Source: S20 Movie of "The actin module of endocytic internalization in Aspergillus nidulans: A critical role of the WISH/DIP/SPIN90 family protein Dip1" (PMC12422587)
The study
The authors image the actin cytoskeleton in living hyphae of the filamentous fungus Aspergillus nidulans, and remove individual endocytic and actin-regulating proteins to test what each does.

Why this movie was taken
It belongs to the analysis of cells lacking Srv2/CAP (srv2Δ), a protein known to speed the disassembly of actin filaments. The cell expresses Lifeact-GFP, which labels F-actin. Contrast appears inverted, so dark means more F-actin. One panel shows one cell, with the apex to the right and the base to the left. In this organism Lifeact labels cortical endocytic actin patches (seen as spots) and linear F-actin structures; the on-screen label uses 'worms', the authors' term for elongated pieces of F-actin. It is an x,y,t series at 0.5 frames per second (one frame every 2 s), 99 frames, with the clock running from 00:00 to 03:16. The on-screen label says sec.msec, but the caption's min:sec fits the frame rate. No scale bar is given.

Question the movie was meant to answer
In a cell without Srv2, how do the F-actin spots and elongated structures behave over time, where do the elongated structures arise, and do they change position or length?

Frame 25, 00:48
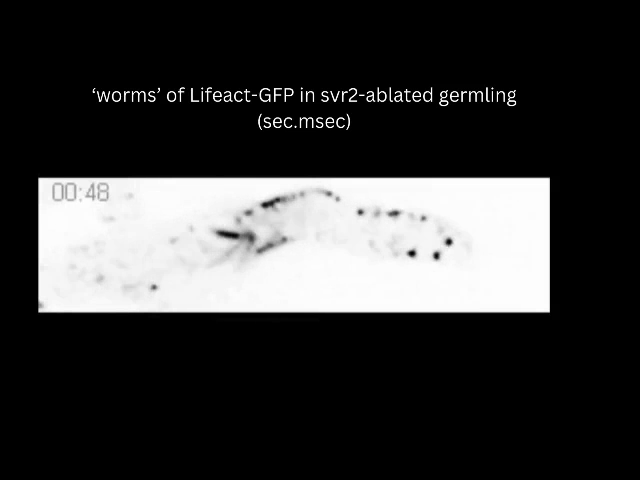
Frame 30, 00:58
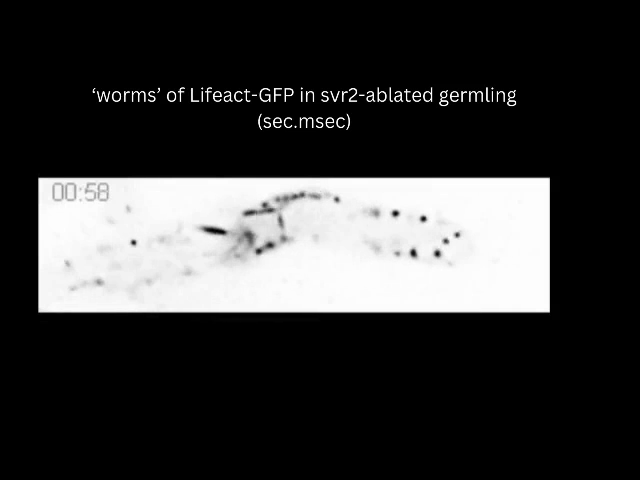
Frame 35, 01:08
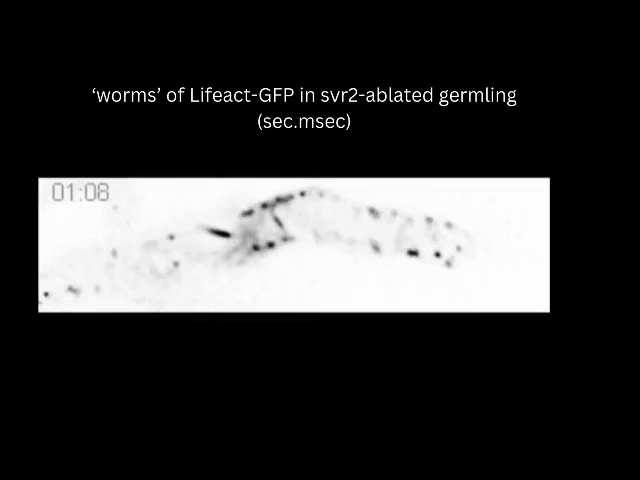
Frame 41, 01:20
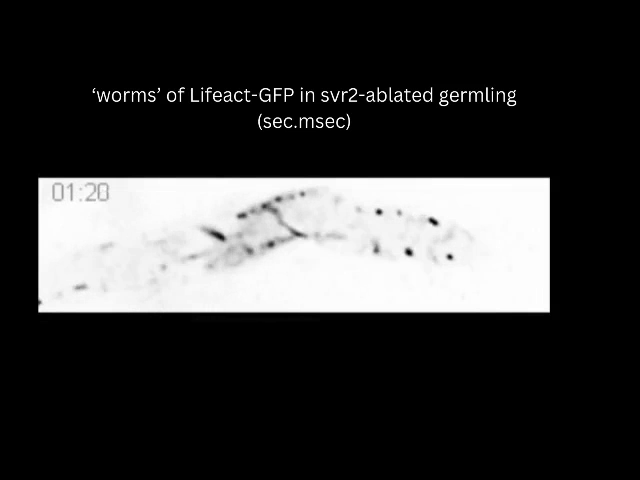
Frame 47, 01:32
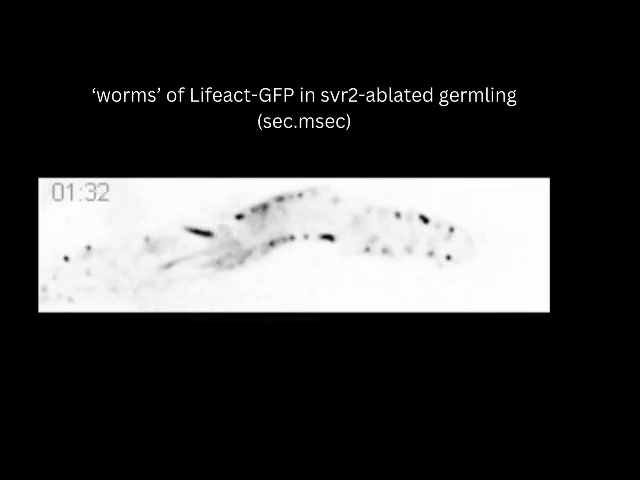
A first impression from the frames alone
A strand extends from a patch row, bridges the cell, then detaches and withdraws to the opposite flank. Seen: an inward spur at 00:50 reaches the opposite flank by about 00:58. It persists for roughly half a minute while becoming oblique, and straightens by 01:22-01:24. It loses its original patch end by 01:26, becomes a hook by 01:28, and a thick bar lies farther along the receiving flank at 01:32. Inference: growth or peeling from a patch-rich cortex, capture by the other cortex, then release and reeling in, perhaps under myosin tension. Capture and release of worms between cortical sites is not covered by the background.

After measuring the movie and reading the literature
Actin strand crosses cell, then joins opposite side
In one mould cell lacking an actin-disassembly protein, a thin actin strand appeared from spots on one side, spanned the cell for about half a minute, let go of its starting side and ended at the opposite side; the paper pictures one very similar event in a cell with no mutation named.

What is missing comes first. No z-stack, motor or coat marker, or cutting experiment exists for this strand, so attachment, capture and tension are untested. The full sequence was seen in one event in one cell and in 0 of 5 other movies opened.

The hypha lacks Srv2/CAP, which helps actin filaments come apart. Two rows of actin patches face each other in mid-cell. At 00:50 a spur appears beneath the upper row and reaches the lower row by about 00:56. It stands out from the interior: peaks of 102-190 in frames 28-44, against a maximum of 65 in frames 51-99, though a few early frames also hold interior structure. I found no splicing, drift or saturation that would create it. Contact with the lower row is less certain at first: 3 of 17 bridge frames do not exceed the highest off-event value of the contact test.

While spanning, it tilts from about 10 to 56 degrees and lengthens from 31 to 49 pixels, its lower end moving apexward mostly late. Straightness hardly changes. At 01:26-01:28 the upper end lets go and a hook remains below. Strand loss matches lower-flank gain in that one interval, but the boxes overlap and the total drops 21% by the next frame. Transfer is therefore plausible, not shown. Nor is it proven that the later bar is the same object.

The observation holds. The interpretation holds in part: appearance from one row and loss of the birth end first are seen; growth, capture and myosin tension are inference. The strand lengthens while bridging, which is not simple reeling-in. Signal doubling before release leaves room for a filament tilting into focus.

In 1 of 3 other srv2-deletion movies (S21), an already existing worm bridges facing patches twice, at about 55-59 s and 65-71 s, and separates. S18 shows cross-links without release; S19 was only sampled. S5 and S12 show no clear bridge by eye in sampled frames.

The source paper covers most of this. It says structures in this mutant often connect opposite patches, that worms originate at patches (citing this movie), and that they move away and towards the apex. Fig 4D, one montage with no mutation named, shows a cable leaving a patch, crossing obliquely, losing its patch end and finishing at the facing flank, although its legend names only nucleation. What remains unwritten is a half-minute bridge, late foot movement and release toward the opposite flank, in one event. I score it low.

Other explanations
1. Existing filament tilting through the focal plane (0.15). For: single plane; strand plus flank signal doubles before release, as focus entry could give; early contact weak. Against: a tip advances from the upper row and both ends lie near the rows for about 30 s. Not excluded; needs z-stacks.
2. Upper part disassembles in place, and the bar is a separate new lower structure (0.12). For: authors report trailing-end depolymerisation; the sum falls soon after release. Against: matching loss and gain in frames 44-45, which could be coincidence or box overlap.
3. Actin ring or septum edge-on (0.02). Against: one-sided birth, swing, detachment.
4. Compression, drift or splice artefact (0.01). Against: checks.
Within the best account, not exclusive of it: capture by the far cortex and tension-driven release (0.12). For: near-straight strand, release within 2-4 s, contacts in S21. Against: strand lengthens while bridging; no force or motor data; S21 worm was not born at a patch row during its bridges.

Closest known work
PMC12422587 (source, opened): Fig 4D is the nearest event; S18 text gives cross-connections in this mutant; S20 caption gives apexward worms. Left as undescribed: half-minute bridge, sliding foot, release toward the opposite flank, in 1 event.
PMC4860496 (opened, passages): A. nidulans tip-born cables elongate and shrink at about 0.6 um/s; high Lifeact reduces actin dynamics. Differs: apical origin, no cross-cell bridge in passages read.
PMC5614989 (not opened, search abstract): fission yeast search-capture-pull-release between cytokinesis nodes; similar cycle in form, different structure and stage.
PMC5014199 (not opened, search abstract): yeast disassembly factors including Srv2; background.

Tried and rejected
Straightening as a tension sign: barely changes. Simple reeling-in while bridging: length grows. Weakest-link contact test: clear in S21, but 3 of 17 S20 bridge frames do not exceed the off-event maximum. Signal balance as proof of transfer: downgraded. Mutant-only event: not tenable given one Fig 4D montage, if that cell is wild type as I take it. Drift, repeats, saturation: not supported. Not run: formin-inactivated and dip1 movies (five-movie limit), S9-S11 worm movies, frame-by-frame measurement of S5, S12, S18 and S19; no tool calls remained for further tests.

